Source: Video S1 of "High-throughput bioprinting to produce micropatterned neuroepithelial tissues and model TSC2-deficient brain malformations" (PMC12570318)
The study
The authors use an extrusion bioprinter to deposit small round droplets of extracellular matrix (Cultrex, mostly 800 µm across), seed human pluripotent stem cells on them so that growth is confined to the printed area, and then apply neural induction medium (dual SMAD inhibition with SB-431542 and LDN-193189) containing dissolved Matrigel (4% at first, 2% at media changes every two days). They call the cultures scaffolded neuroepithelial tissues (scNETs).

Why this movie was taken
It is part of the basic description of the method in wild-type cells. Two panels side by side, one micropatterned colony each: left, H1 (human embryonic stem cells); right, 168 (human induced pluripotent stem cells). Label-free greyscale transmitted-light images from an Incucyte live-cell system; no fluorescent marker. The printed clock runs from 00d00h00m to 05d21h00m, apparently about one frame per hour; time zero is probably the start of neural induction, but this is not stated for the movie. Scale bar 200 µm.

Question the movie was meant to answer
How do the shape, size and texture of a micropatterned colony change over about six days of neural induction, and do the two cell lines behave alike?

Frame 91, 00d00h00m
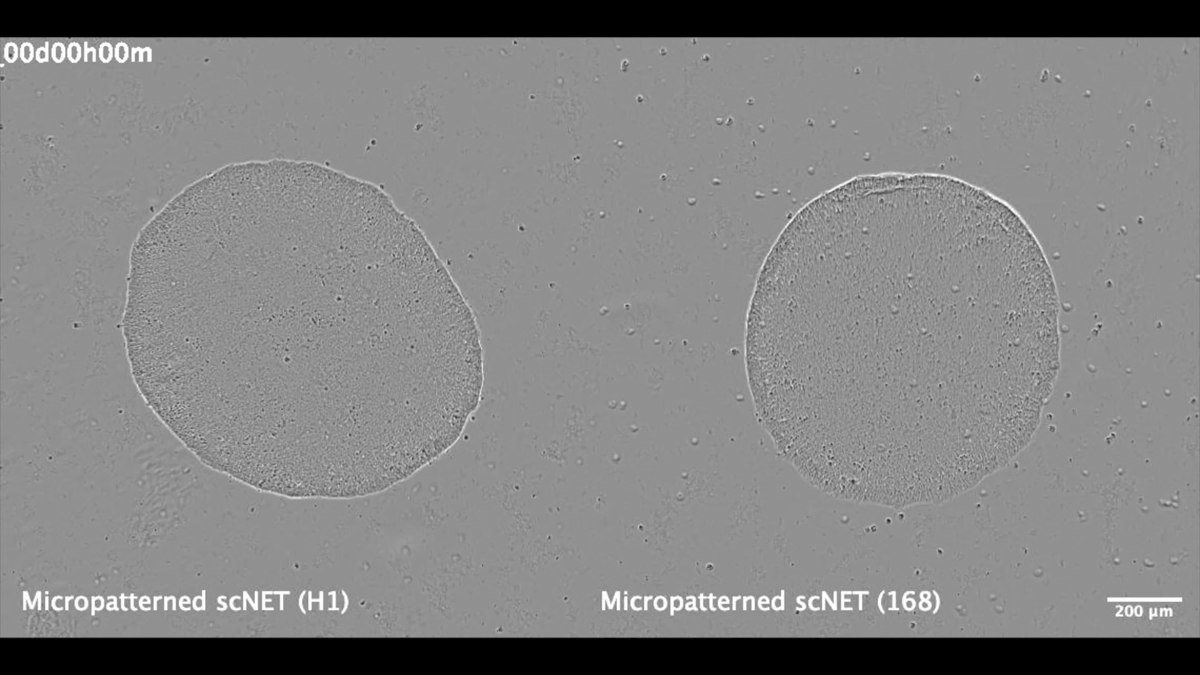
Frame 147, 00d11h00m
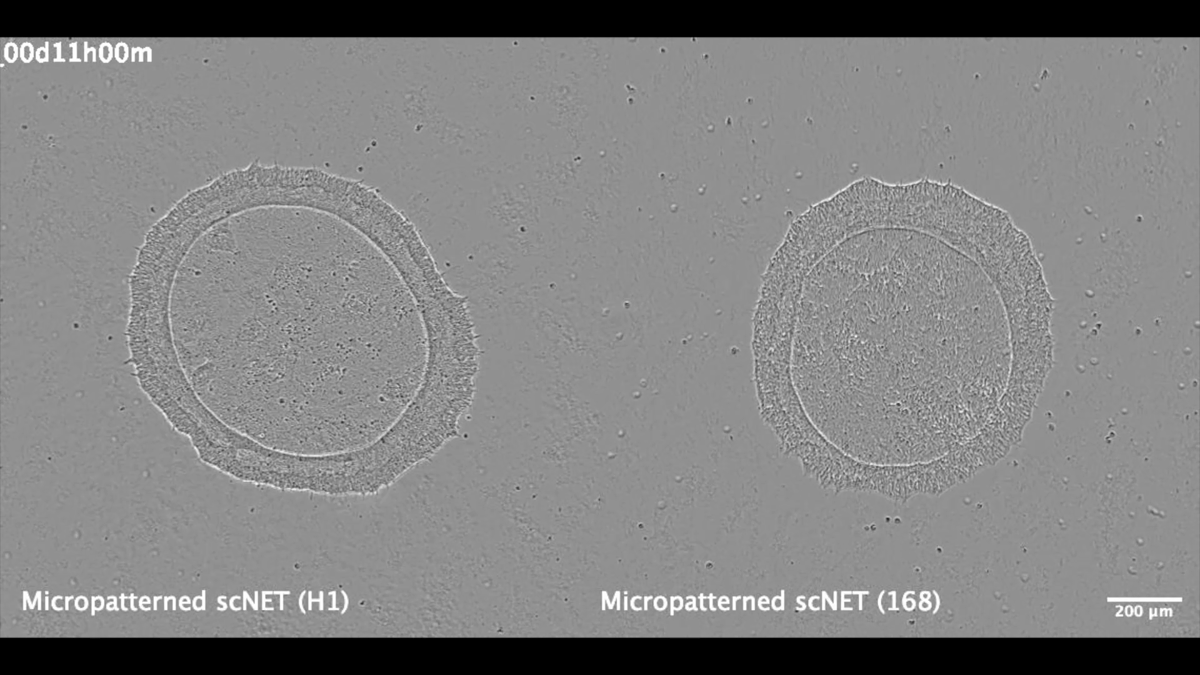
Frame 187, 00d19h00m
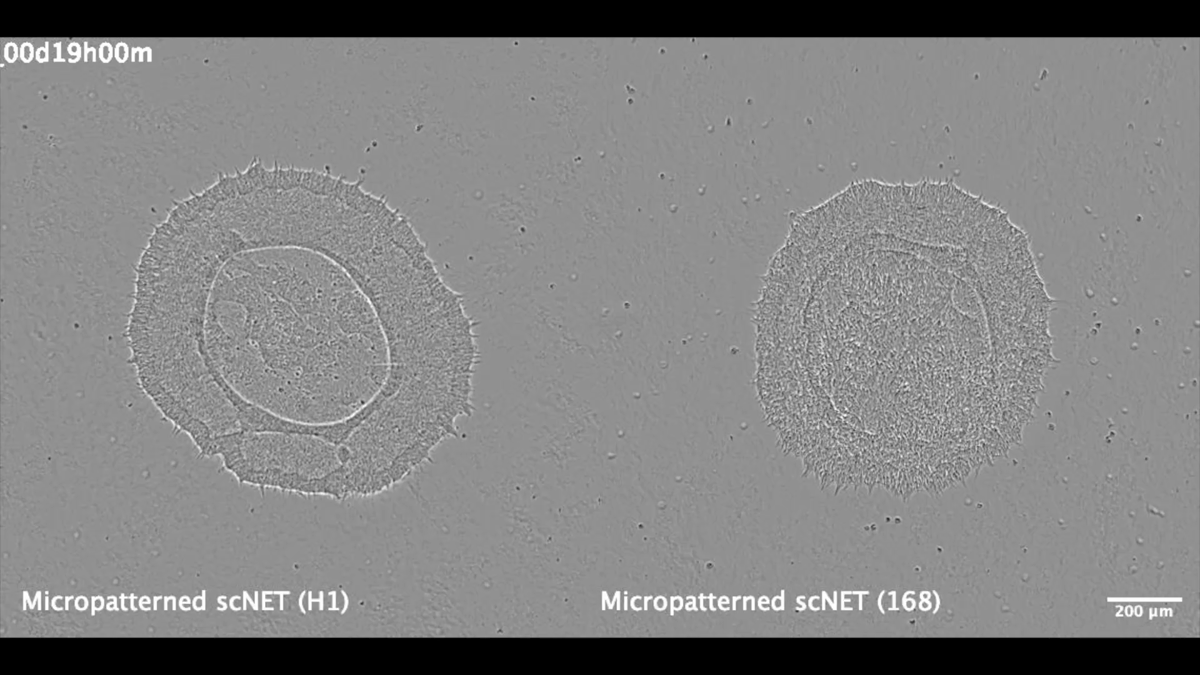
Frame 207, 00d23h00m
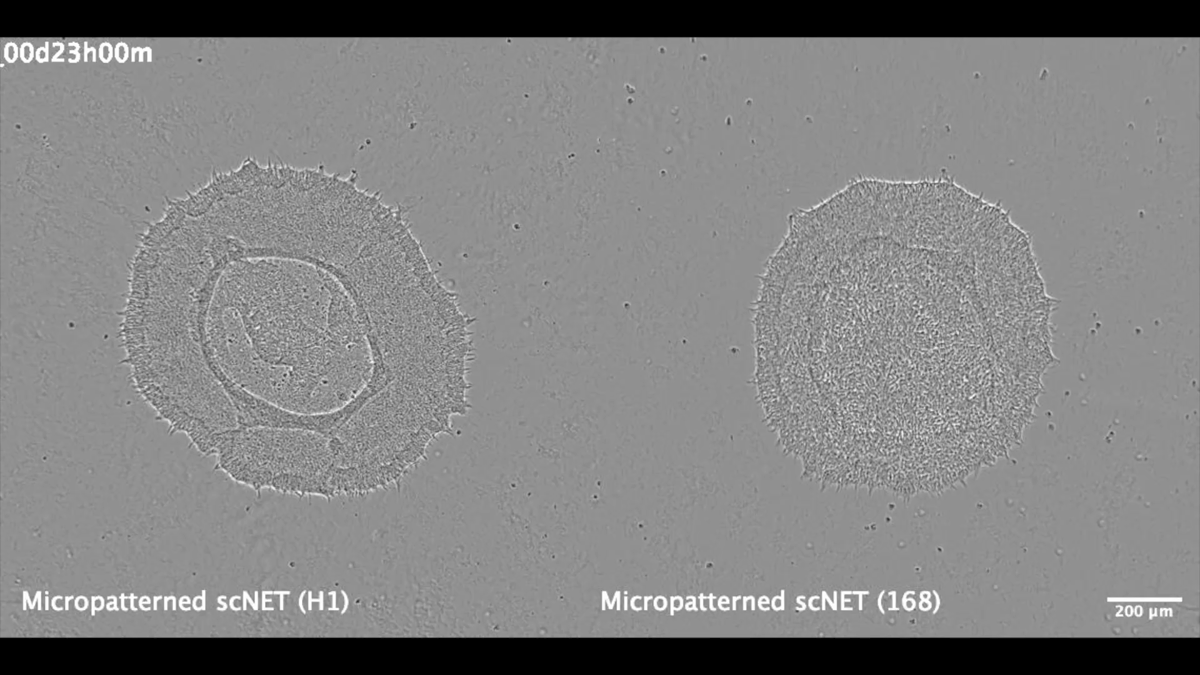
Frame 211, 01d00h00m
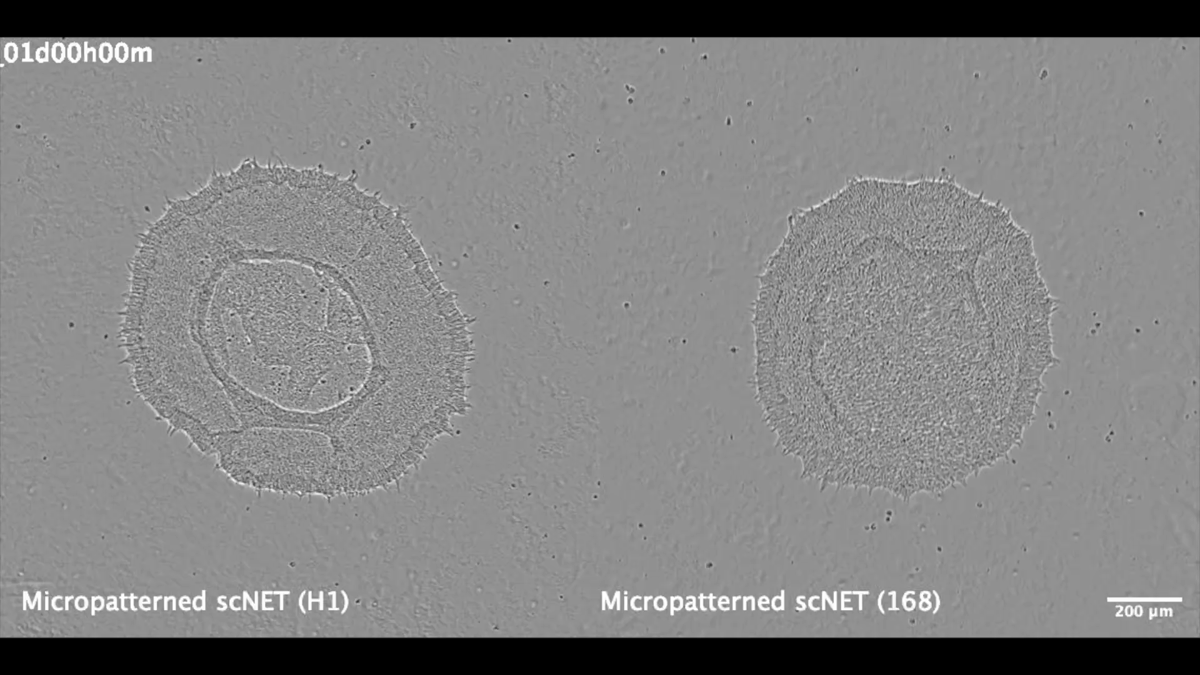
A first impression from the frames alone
A sharp inward front starts within hours, before neural fate is likely. Frames: a smooth line separates from the margin by about 3 h in 168 and encircles both colonies by 7 h. It moves inward while the outer boundary also shrinks. The background mentions confinement and neural induction but no folding. Established: MDCK sheets overlaid with collagen fold inward from their edges. Inference: contact with dissolved Matrigel above the free edge triggers a mechanical fold independent of SMAD inhibition. Height is not visible, so a lifting edge, a crawling second layer or a spreading fluid pocket remain possible.

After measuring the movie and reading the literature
Stem-cell colonies fold inward from the rim
In both filmed stem-cell colonies a line leaves the rim within hours and sweeps toward the centre, most likely the edge folding over as a second layer; the source paper already shows this, and kidney cells do much the same under a collagen gel.

The test that would settle the cause, removing Matrigel and the SMAD inhibitors separately, is absent from every movie and figure I looked at, and there are no sections at 2-14 h. What follows is firm on the line and softer on what drives it.

In 2 of 2 filmed colonies a smooth line leaves the margin and closes inward. By 7 h it is clear at 99% of angles in both. In 168 a short arc is already present in the first frame, so the clock does not capture its start. My first tracker favoured inward steps and drifted inward even where there was no line. Repeating it with symmetric search, forward and backward, gave the same positions: H1 796 to 487 µm in diameter from 7 to 19 h, and 168 710 to 550 µm from 7 to 15 h. After 15 h the 168 track is unreliable and I drop it. The front moves at about 14 µm/h in H1 and 9-11 µm/h in 168; late slowing is clear only in H1. The outer outline loses 10-11% of its area.

What is the line? The movie has no height. The paper's H1 sections show one nuclear layer on day 0 and two, with F-actin between, at the rims on day 1 (Fig S2A), and its schematic draws an edge fold. A second layer is well supported; that the moving line is its lip is inference, and rolling and crawling could not be told apart. If the rim is double, total sheet area is about 1.4 times its peak by 15 h, so flattening, spreading or growth must contribute. MDCK sheets under collagen fold from the periphery in the same way and gain area by flattening.

The trigger is open. Matrigel and inhibitors arrive together. Precedents favour Matrigel, but a peripheral fold also occurs in a differently induced micropattern. Independence from SMAD inhibition is untested.

The finding is not new. The authors state that multilayering starts at the edge within 2-4 h and progresses inward, show it in Fig 1C and S2B, and credit Matrigel. Day-1 rings are visible in further colonies (Fig S3C; Video S3). What remains is a measured speed and an area estimate from two colonies, with PMC4149355 as a close precedent. A two-by-two removal of Matrigel and SB/LDN, with sections at 2-7 h, is the useful next step.

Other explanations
1) A crawling or piled-up second layer, not a continuous fold: 15%. For: fast advance with little margin loss; the authors' word 'multilayering'. Against: one smooth closed contour; F-actin between layers at day 1. Patch matching could not decide.
2) Fluid pocket or blister: under 5%. For: bright smooth line. Against: two nuclear layers at day 1; cell-like texture in the rim.
3) Thickening by crowding or pseudostratification: about 5%. For: the paper's word 'thickening'; the day-1 sections are low resolution. Against: a sharp moving line.
4) Artefact of focus, display or tracker: under 2% for the line, seen by eye and in the published stills. The tracker's inward bias was real, was tested, and removed the late 168 numbers.
5) Trigger is dual-SMAD inhibition or the mTeSR-to-NIM change: about 30%, untested. Mesoendoderm-primed micropatterns also fold at the periphery by 56 h, and TGF-beta inhibition attenuates that (PMC7927627). That argues against SB driving folds, but in a different system, and also shows that peripheral folds can arise under other protocols.

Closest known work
PMC12570318 (source, opened): reports the same event from the same movie. Left unreported: speed and area balance, in 2 colonies.
Nearest other paper, PMC4149355 (opened): MDCK sheets fold from the periphery immediately after collagen overlay and move inward at constant velocity; outline kept, sheet area doubles, top-layer cells flatten, roscovitine does not prevent it; integrin-beta1 or Rac1 inhibition slows it, ROCK inhibition does not. Same: geometry, early start, gain of sheet area. Different: cell type, a gel in place of dissolved Matrigel, outline loses about 10% here, late slowing in H1.
PMC13341112 (opened): hPSC colonies on 250 µm micropatterns embedded in concentrated Matrigel fold into single-lumen cysts, with SB/LDN/WNT inhibitor started at the same time. Same: folding of hPSC micropatterns attributed to Matrigel. Different: small islands, no front followed in the passages read; it does not separate the factors there either.
PMC7927627 (opened): peripheral fold in mesoendoderm-primed micropatterns at 56 h, attenuated by SB431542; slower and differently induced.
Karzbrun et al. 2021, cited in PMC13341112 and, from memory, the source's ref 8: not read; the id I tried was not in the open collection. It may well contain this event.

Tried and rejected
First tracker followed the outer halo, and in 168 part of the rim: discarded. Scale bar misread as 55 px: corrected to 74 px. Second tracker had an inward bias: in a ridge-free core it drifted inward too; repeated with symmetric search, which kept H1 to 19 h and 168 to 15 h. Withdrawn from my first report: 168 diameters, rim widths, area and speed after 15 h, and slowing 'in both lines'. Patch matching for cell motion failed, median correlation 0.20-0.35, and showed no case where it worked, so it counts for nothing.

